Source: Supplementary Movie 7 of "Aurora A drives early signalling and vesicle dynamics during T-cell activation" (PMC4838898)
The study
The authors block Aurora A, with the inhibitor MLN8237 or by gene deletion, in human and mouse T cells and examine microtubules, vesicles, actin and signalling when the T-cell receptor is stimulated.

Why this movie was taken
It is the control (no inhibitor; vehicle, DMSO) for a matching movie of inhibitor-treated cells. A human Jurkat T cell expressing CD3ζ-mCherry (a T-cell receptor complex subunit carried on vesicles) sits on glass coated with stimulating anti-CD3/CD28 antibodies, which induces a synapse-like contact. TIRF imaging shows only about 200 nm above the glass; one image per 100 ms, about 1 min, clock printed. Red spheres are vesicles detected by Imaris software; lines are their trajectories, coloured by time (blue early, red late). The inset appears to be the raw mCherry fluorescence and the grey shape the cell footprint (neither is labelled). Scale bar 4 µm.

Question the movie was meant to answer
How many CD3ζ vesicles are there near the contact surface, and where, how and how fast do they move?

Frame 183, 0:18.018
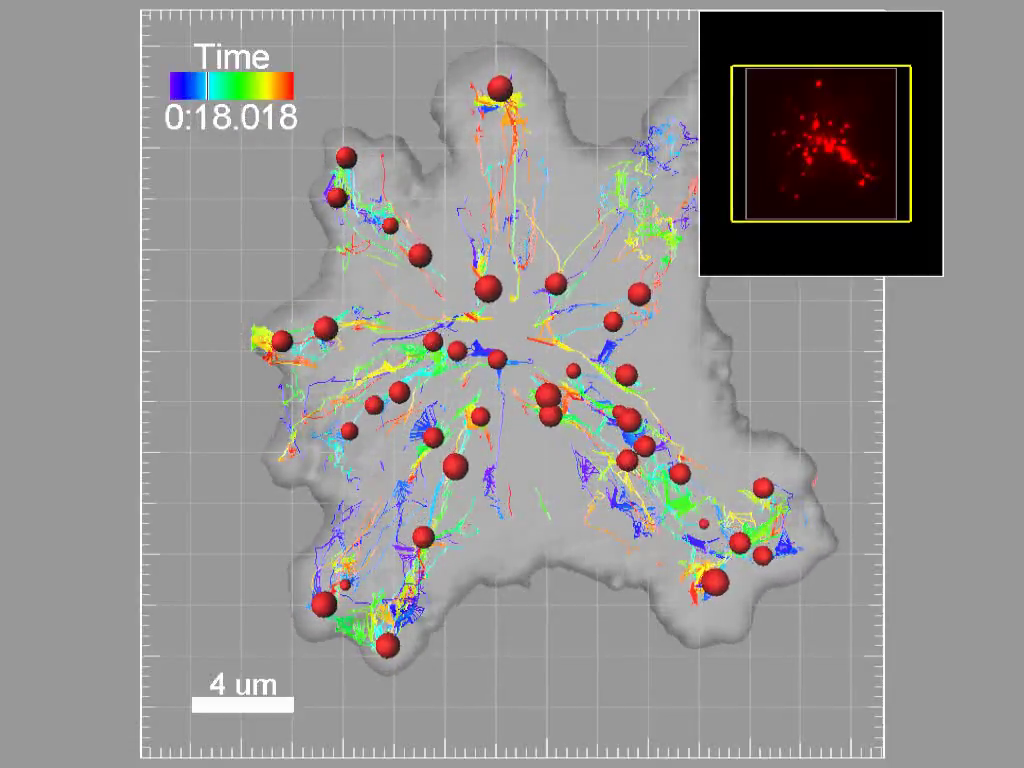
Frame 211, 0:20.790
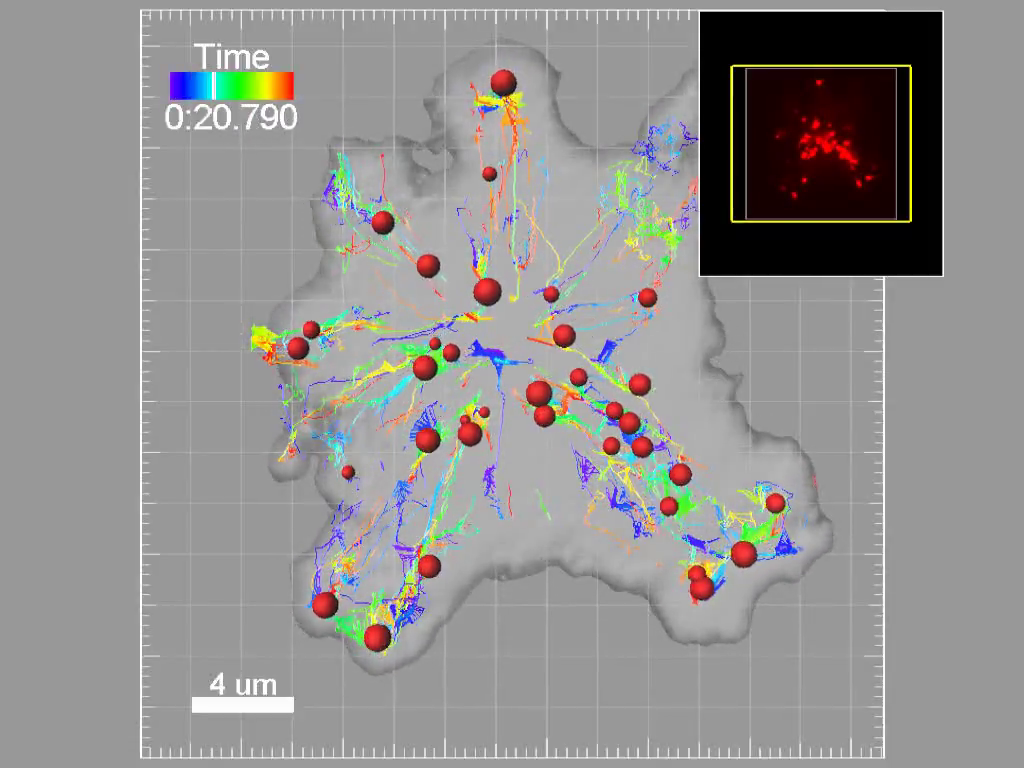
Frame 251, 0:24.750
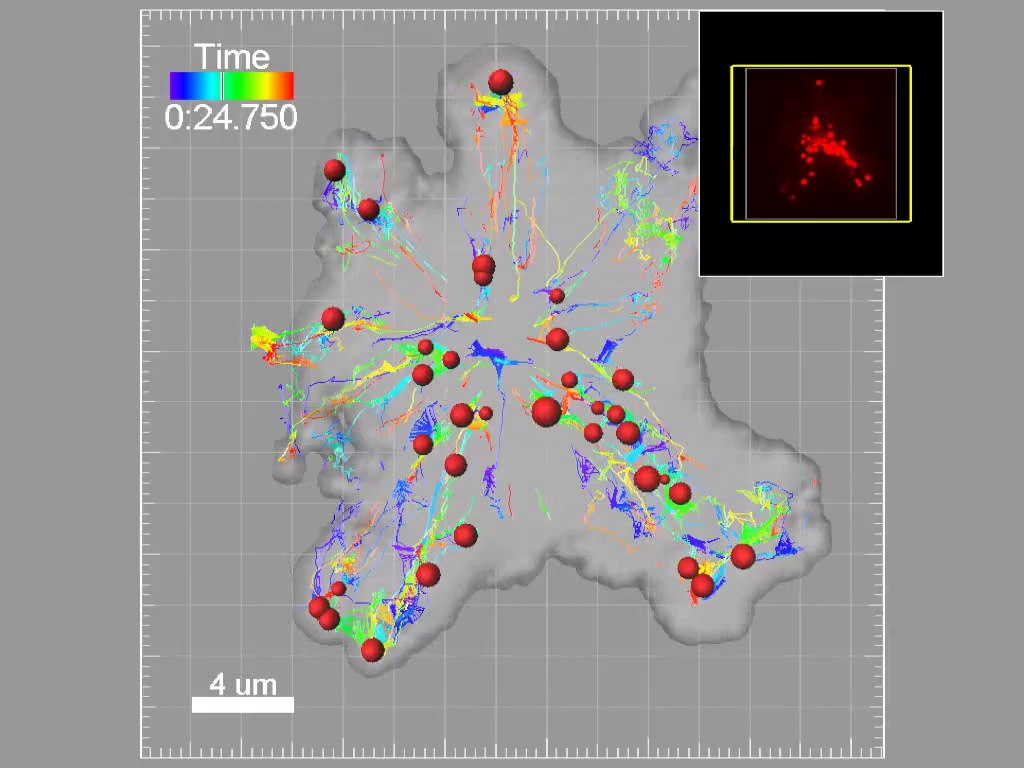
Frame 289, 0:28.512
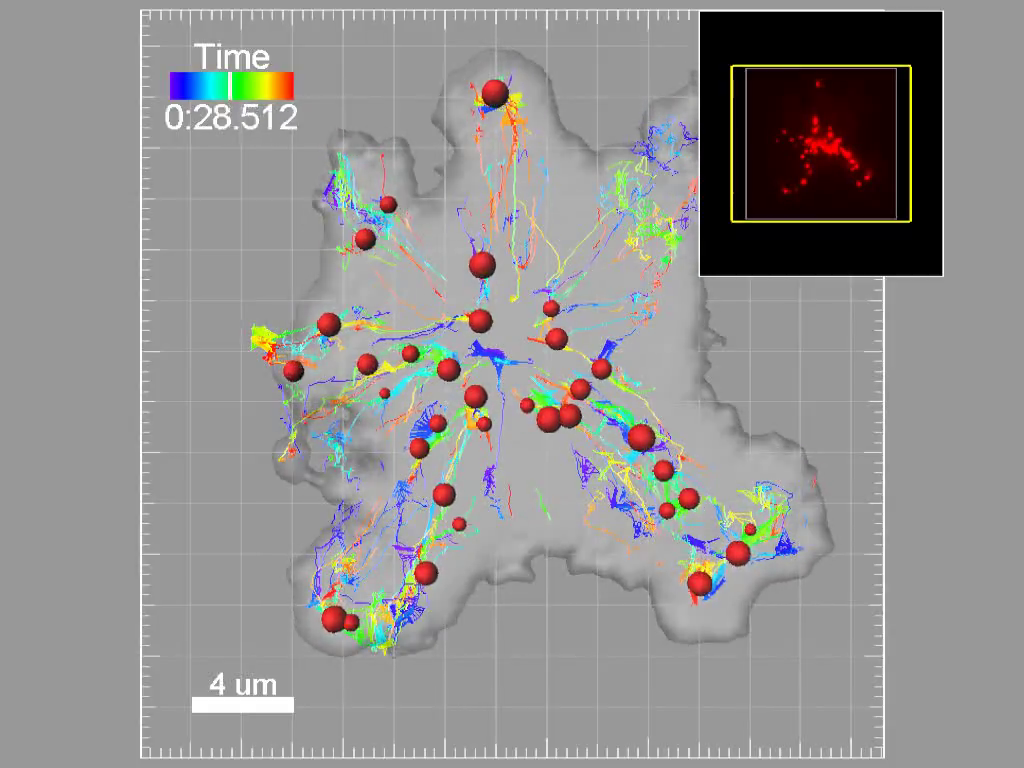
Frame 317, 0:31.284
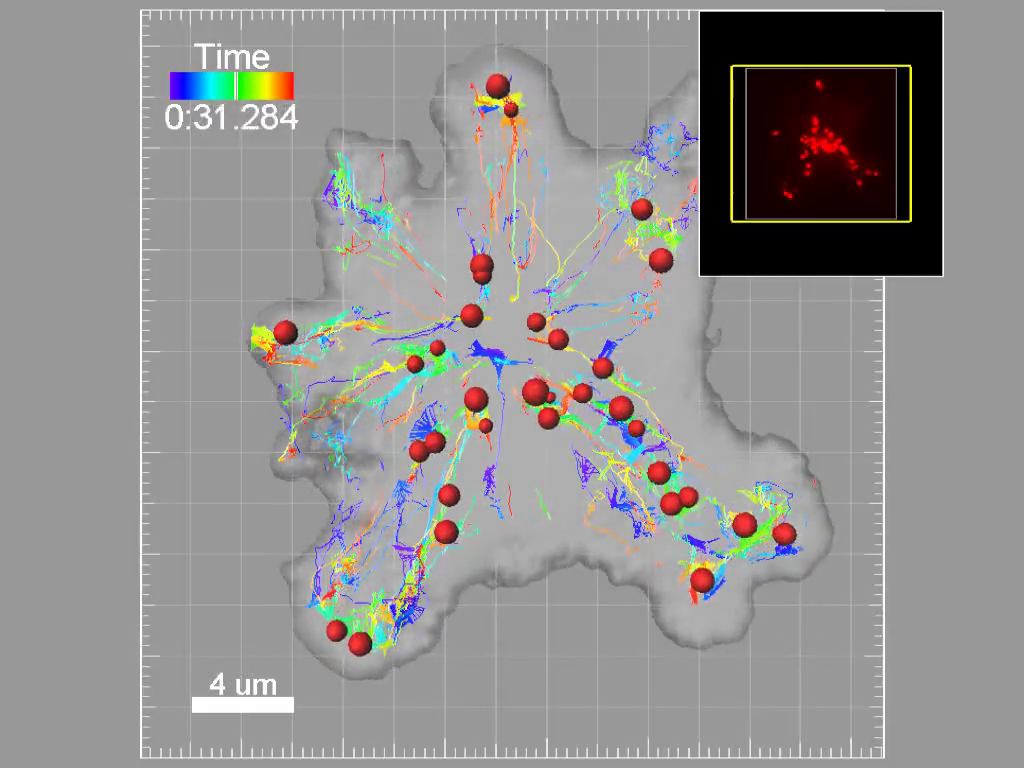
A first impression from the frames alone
Vesicles park at sites short of the centre and stay for tens of seconds while other cargo passes. In the sampled frames, the vesicle that comes in from below the inset (frames 172-223) stops about 2.5 µm short of the convergence point. A detection then stays there within a few tenths of a micrometre to the end, about 37 s. The spot that appears just above the centre at frame 258 stays similarly fixed for about 34 s. A large spot farther above the centre and one below it occupy nearly the same sites, within about 1 µm, all minute. The notes report pauses but not this persistence. A motor pause or free diffusion should not hold a vesicle this still for so long. Inference: inward transport may end at discrete tethers (pericentrosomal actin, Golgi or recycling-endosome elements, or membrane docking sites) that form a parking zone, not at the centrosome itself. Identity between sampled frames is assumed.

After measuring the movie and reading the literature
T-cell receptor vesicles often rest near the synapse centre
In one control T cell, two of the four named sites near the point where vesicle tracks converge stayed occupied for over half a minute, but by more than one vesicle; resting was commoner near the centre, also happened at the edge and in the drug-treated cell, and resembles the long stops already measured for other vesicles in activated immune cells.

What cannot be tested comes first. No file marks the centrosome, Golgi, recycling endosomes, actin or membrane together with these vesicles, so the proposed tethers remain untested. A test of exchange of vesicles at the resting places was run and came out against it.

T cells carry receptor subunits on vesicles that ride microtubules. The first reader saw vesicles stop short of the convergence point and stay. In this one control cell, 2 of the 4 named sites do stay occupied. One vesicle ran in about 3.5 µm in 4 s, stopped 2.25 µm short at 21 s, and a detection lies within 0.5 µm of that site from 24 s to the end; a second site, 1.4 µm from the point, is filled from about 25 s. The point itself is uncertain by about 1.4 µm. The raw inset shows lasting brightness steps at both.

None of the 4 is shown to be one vesicle at a fixed spot throughout. A second vesicle reached the first site at about 47 s, after which one stayed and one went about 1 µm inward. A newcomer joined the second site at about 41.5 s. The site below changed occupant; the far one shifted by almost 1 µm.

Is rest central? For short stillness, yes: the still fraction is 0.33 higher within 3.5 µm (95% 0.18-0.45, resampling 118 tracks), and this survives other cuts and moving the centre. For long holds it is weak: 7 of 39 inside against 2 of 76 outside at 3.5 µm, but 3 of 21 against 6 of 94 at 2.5 µm (p=0.36), and a lobe-tip site was held for 34 s. The one Aurora A-inhibited cell also rests in a ring, with sites held up to 55 s, but its holds over 10 s are not central (p=0.49).

Did the two meetings mean exchange stations? Mobile tracks visited 6 of 15 central long holds, where random angles at the same radius give 10.5. This is no support.

The paper shows the track map in Fig. 4c and plots number and speed, not dwell. Long near-immobile stops are known for lytic granules on the same kind of glass (PMC4546685), for VAMP7 vesicles at Jurkat microclusters (PMC5964120), and in resting NK cells (PMC2943471). What is left as new is a radial bias of stillness for CD3ζ vesicles in one cell.

I judge ordinary docking or holding 65% likely and dedicated pericentral tethers 12%.

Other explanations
(1) Discrete pericentral tethers where inward transport ends (the first reader): 12%. For: central bias of stillness. Against: at R, 1 of 2 vesicles went on about 1 µm inward; 2 of 4 named sites changed occupant or moved; long holds at lobe tips; visits to long-hold sites are not above chance. Actin, Golgi and endosome versions untested.
(2) Sorting/recycling endosomes exchanging carriers: 6%. For: meeting then separation at 2 of 2 well-followed sites. Against: in the whole cell mobile tracks visit 6/15 central holds >10 s, against a mean of 10.5 (range 6-13) at random angles of equal radius, so visits are if anything fewer than chance; outside 5/11 v 4.55. The null includes crowded spokes, and hidden merges lower the observed count, so it is not proof of avoidance.
(3) Surface CD3ζ fixed by the antibody, or left by fusion: 8%. Against: R travelled in; TOP wanders about 0.2 µm. A flash could be hidden by saturation.
(4) Crowding/linking artefact as the whole story: 4%; true in part (R after 47 s, TOP after 41.5 s, BELOW).
(5) Stalling where usable microtubules end: 5%; the static ring in the inhibited cell fits; no microtubule channel here.

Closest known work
Nearest opened: PMC4546685 (passages): lytic granules, human CTL synapse, TIRF; dwell 0-239 s, mean 28.5 s for fusing ones; almost immobile for tens of seconds, then moving. Same: glass, time scale, stop-and-go. Different: cargo, cell, no dwell against distance to the convergence point.
PMC5964120 (passages): VAMP7 vesicles in Jurkat cells run between ZAP-70 microclusters and dwell on them. Same: cell line, runs ending in holds. Different: cargo, hold sites are surface microclusters.
PMC2943471 (passages): unstimulated NK cells, 31% of lytic granules immobile, 15.2% after Rab27a knock-down. Same: caged/immobile class and a tether-like factor. Different: not a synapse.
Abstract only: PMC6599081 (GMAP210 tethers LAT vesicles to Golgi), PMC11844255 (GCC2 tethers NK granules to Golgi), PMC6255827 (pericentriolar CD3ζ vesicles).
Left as new: only the radial bias of stillness for CD3ζ vesicles, in one control cell; my 8 searches found no such map, which is a limited search (last one).

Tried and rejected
Exchange stations as a general feature: visits to holds not above chance. Long holds as firmly pericentral: depends on the cut. One vesicle per site throughout: rejected. Shared drift: not sufficient. First detector double-counted, second gave no output, third can merge touching spheres; overview plot unreadable; first inset registration implausible and replaced. Coloured trajectories as proof of a single hold dropped, since spheres and later colours cover them. Intensity additivity at meetings not testable: inset saturated. Acute actin loss, bleaching and co-imaging cannot be done on these files.

